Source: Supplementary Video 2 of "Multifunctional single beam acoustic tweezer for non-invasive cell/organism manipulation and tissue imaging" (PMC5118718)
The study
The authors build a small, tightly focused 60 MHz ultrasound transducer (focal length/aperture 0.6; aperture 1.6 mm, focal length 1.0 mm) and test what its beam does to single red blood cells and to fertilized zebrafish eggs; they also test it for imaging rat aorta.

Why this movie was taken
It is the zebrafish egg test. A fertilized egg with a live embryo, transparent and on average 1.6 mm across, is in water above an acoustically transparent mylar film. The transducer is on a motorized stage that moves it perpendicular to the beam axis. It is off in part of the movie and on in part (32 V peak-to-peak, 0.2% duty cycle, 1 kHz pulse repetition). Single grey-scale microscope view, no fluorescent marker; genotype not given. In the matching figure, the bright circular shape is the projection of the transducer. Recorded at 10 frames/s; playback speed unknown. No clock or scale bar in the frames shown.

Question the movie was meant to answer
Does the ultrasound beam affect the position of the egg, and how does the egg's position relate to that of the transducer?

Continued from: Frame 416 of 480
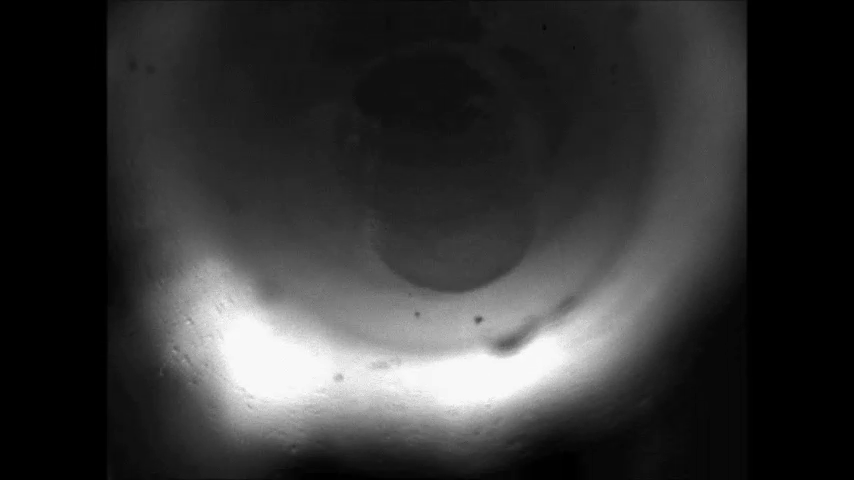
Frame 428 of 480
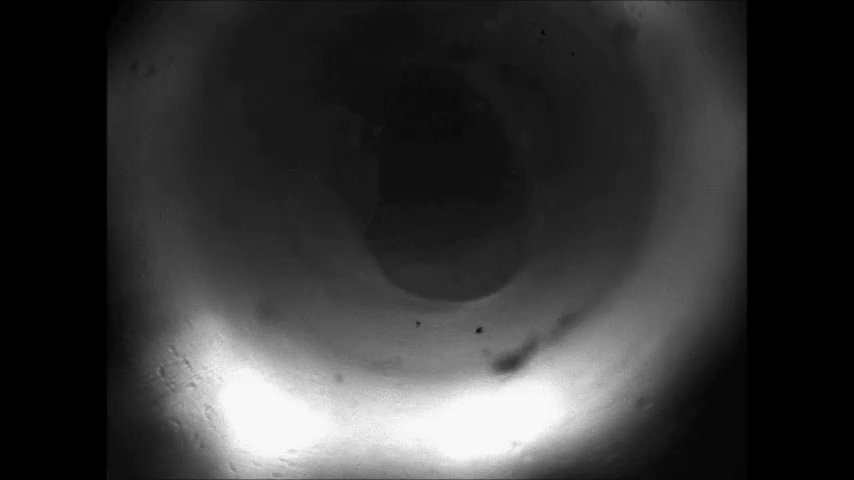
The egg finishes its move away from the former particle-side position, pauses, then turns back as the presumed transducer reverses. Over about 1.2 s at the recording rate, the ring at first stands still; the egg completes its catch-up in the first 0.1 s and then rests. The ring then steps back toward the side bearing the particles and the egg follows 0.1–0.2 s later. In the last frame the ring jumps ahead by nearly twice as much and the egg has followed only part of the way, while a spot on the surroundings stays fixed. This supports the suspected lag: the sideways pull must work against inertia, water drag and support contact. The beam's state is still not shown.

The roll reverses too. On the return the specks below the yolk sharpen again, while the chorion's particle cluster travels about twice as far, as expected if the specks are rolling back toward the contact point. The yolk's lower outline narrows and then broadens, and its notched flank beside probable embryo becomes clearer. Since this follows the roll and is partly reversible, a changed view explains it better than contraction. No separate twitch is evident.

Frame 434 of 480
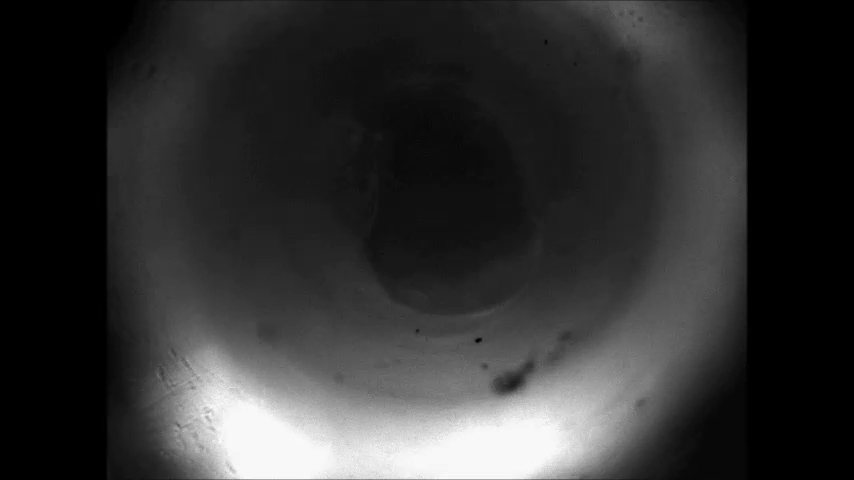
The egg catches up with the presumed transducer, settles, and is then left behind again, the clearest sign yet of a short lag. In the first 0.2 s at the recording rate, the yolk and the chorion's particles keep moving toward the particle side although the light ring, which had just jumped that way, adds only a small step. Both then rest for about 0.2 s. In the last two steps the ring moves off again: the egg does not stir in the first and covers only part of the distance in the second, while a spot on the surroundings stays fixed. A catch-up of 0.1–0.2 s fits a body this size accelerating against water drag and support contact under a sideways pull; the beam's state is still not shown.

Rolling continues, since the cluster again travels about twice as far as the sharp specks and comes closer to focus. A faint arc appears below the yolk and its flank beside the probable embryo becomes better defined. Both features accompany the roll and light change, so refraction or a new view explains them better than contraction. No separate twitch is evident.

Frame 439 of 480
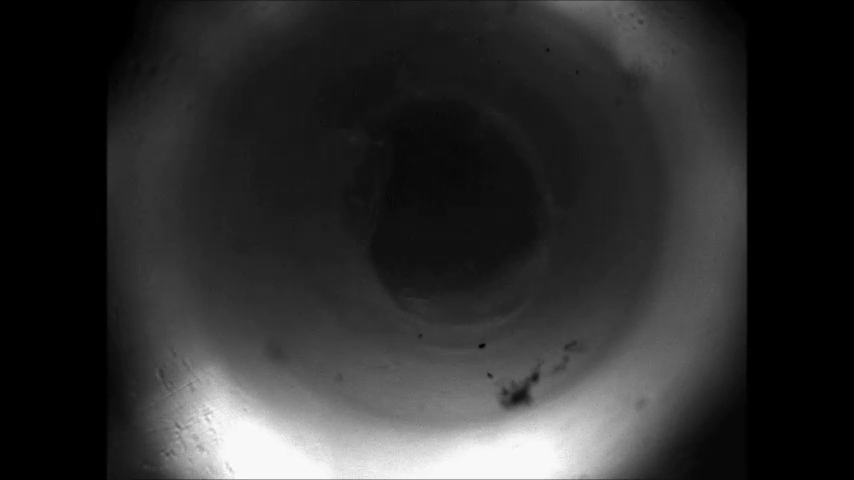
The egg catches up with the presumed transducer again and settles, repeating the short lag seen in the last interval. The light ring finishes its move toward the particle side within about 0.2 s at the recording rate. The yolk and chorion particles follow through those steps, creep slightly in the next, then rest for about 0.2 s without springing back, while pits on the surroundings stay fixed. A repeated lag of this length makes a sideways pull damped by water drag and support contact more convincing, though the beam's state is still not shown.

The roll shows as graded movement across the chorion: the speck nearest the yolk moves least, the next speck more and the main cluster about twice as far. The cluster also sharpens into separate clumps, as expected if rolling lowers it toward the focal plane and the support.

The yolk looks rounder and its lower streaks reappear, then persist at rest, again favouring a changed view over contraction. No separate twitch is evident.

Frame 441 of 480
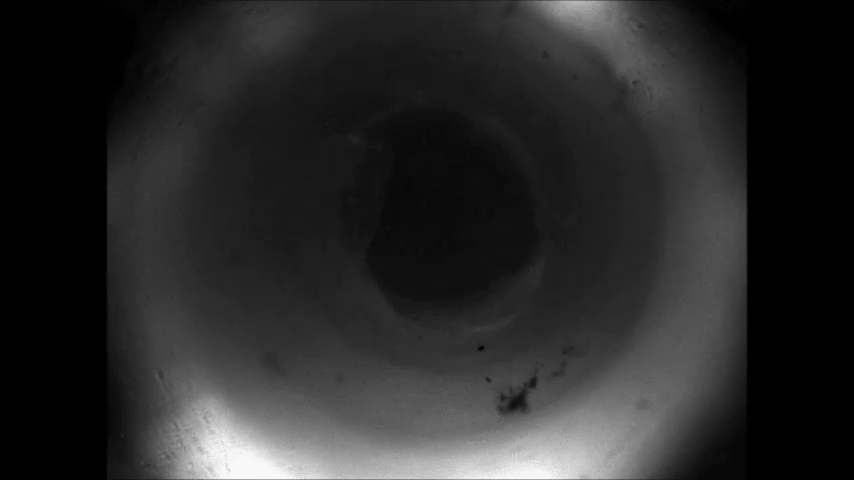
The egg starts after the presumed transducer again, and the delay shows at the onset of the move. Over about 0.2 s at the recording rate, the light ring advances toward the particle side in both steps, but the yolk and chorion particles barely stir in the first. They move clearly in the second; the chorion's rim mark and the yolk have so far covered a little over a third of the ring's travel and the main cluster about a fifth, while a spot on the surroundings stays fixed. A start-up lag from rest fits the earlier catch-ups: the pull must build as the beam axis moves off the egg, then overcome inertia, drag and support contact. The beam's state is still not shown.

The roll also continues. The sharp speck nearest the yolk moves least and the cluster about twice as far, gaining sharpness, while marks on the chorion's opposite side blur. The yolk's lower streaks vanish in the second step, as shadow and roll change the view, so this is not evidence of tissue change. No separate twitch is evident.

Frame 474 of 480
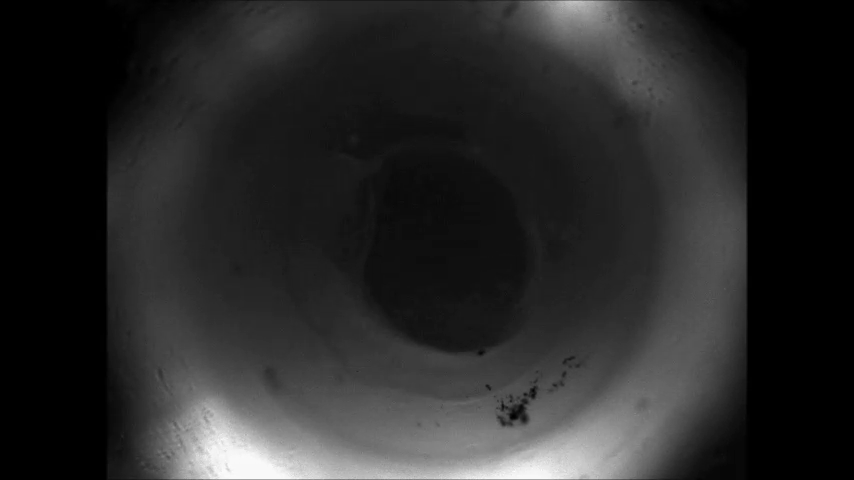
The egg completes its catch-up with the presumed transducer and settles again toward the particle side. Nearly all the chorion's travel falls within the first 0.2 s at the recording rate. For the remaining 3 s or so, the light ring stays put and the particles barely creep, with no spring-back of the chorion, as expected when drag and support contact damp a sideways pull. The beam's state is still not shown.

The cluster again moves more than twice as far as the speck nearest the yolk and sharpens into separate clumps, so rolling probably brings it closer to the focal plane.

The yolk keeps edging the same way after the chorion has almost stopped, until its margin meets the speck, so the speck is not fixed to the yolk. The yolk is probably resettling slowly in the perivitelline fluid, although a slight residual roll or refraction could contribute. Then, in the last 0.2 s, the yolk and embryo jerk back the other way by about 0.5% of the egg's diameter while the chorion and the ring stay still. This is probably a weak twitch, like the jerks seen before the egg first moved. The yolk's narrower outline and the dark band beyond its far rim probably reflect the changed view. The egg looks intact.

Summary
The system is a live zebrafish embryo on its yolk, loosely enclosed by a chorion and probably held at rest by weight and contact with its support. Times assume 10 frames/s. Until 17.6 s the chorion ignored repeated sweeps of the light ring that marks the transducer, so stage motion and stirred water alone did not move it.

At about 17.6 s the egg shifted by some 6% of its diameter while the ring stood still, and it stayed shifted. From then to about 44 s it followed the ring's stepwise motion in several directions, its outline covering roughly three-quarters to nine-tenths of the ring's travel. It usually started 0.1–0.2 s late, sometimes jumped a few tenths of a second after a step, and settled without the chorion springing back. Points near the support moved least and the outline most, so the egg largely rolled. The likely mechanism is momentum transfer as egg structures scatter and absorb sound, giving a sideways pull opposed by drag and support contact. The embryo made a few brief, weak jerks inside the chorion; no obvious damage was seen.

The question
Yes, most probably the beam moves the egg, and the egg then keeps a preferred position relative to the transducer. The egg stays still through the sweeps of frames 1–176, rolls at 176–180 with the transducer stationary, follows it both ways in 188–392, turns a corner in 397–402, and reverses with it in 416–442. While the transducer moves, the egg trails by up to about an eighth of its diameter; when the transducer rests, the egg comes back to nearly the same offset from it, within a few per cent of its diameter (frames 204, 392, 446 and 480). Following in several directions favours attraction over a one-way push. In the paper's red-cell movie one cell likewise travels with the bright spot while its neighbours stay. The causal answer is only partial, because no frame shows when the beam is on. The frames also do not establish levitation, trap strength or exact centring on the acoustic focus.

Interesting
1. The embryo seems to twitch. The yolk and embryo jerk by about 0.5% of the egg's diameter within 0.2 s, while the chorion and transducer stay still, at about 3.4, 15.7, 17.3 and 47.3 s. The first two occur well before the egg moves, so they are probably spontaneous. Confidence is moderate. In zebrafish, spontaneous coiling is thought to depend on motor neurons first present at about 17 h (PMC8374338). Staged embryos, brighter imaging, sham-beam controls and a paralysed control would test this.

2. The first roll begins 0.2–0.3 s after one of these jerks. The beam is the likelier cause, since similar jerks left the chorion still, but a twitch may help free an egg stuck by friction. Confidence is low. Repeating the switch-on with a recorded beam signal would separate them.

3. The yolk changes from a nearly round outline (frame 1) to a narrower, indented one (frame 474), and it crept after the chorion stopped (442–472). A new viewing angle and slow resettling in the perivitelline fluid are likeliest; deformation by sound is possible. Confidence in deformation is low. Switching the beam over an immobilized egg during three-dimensional imaging would test it.

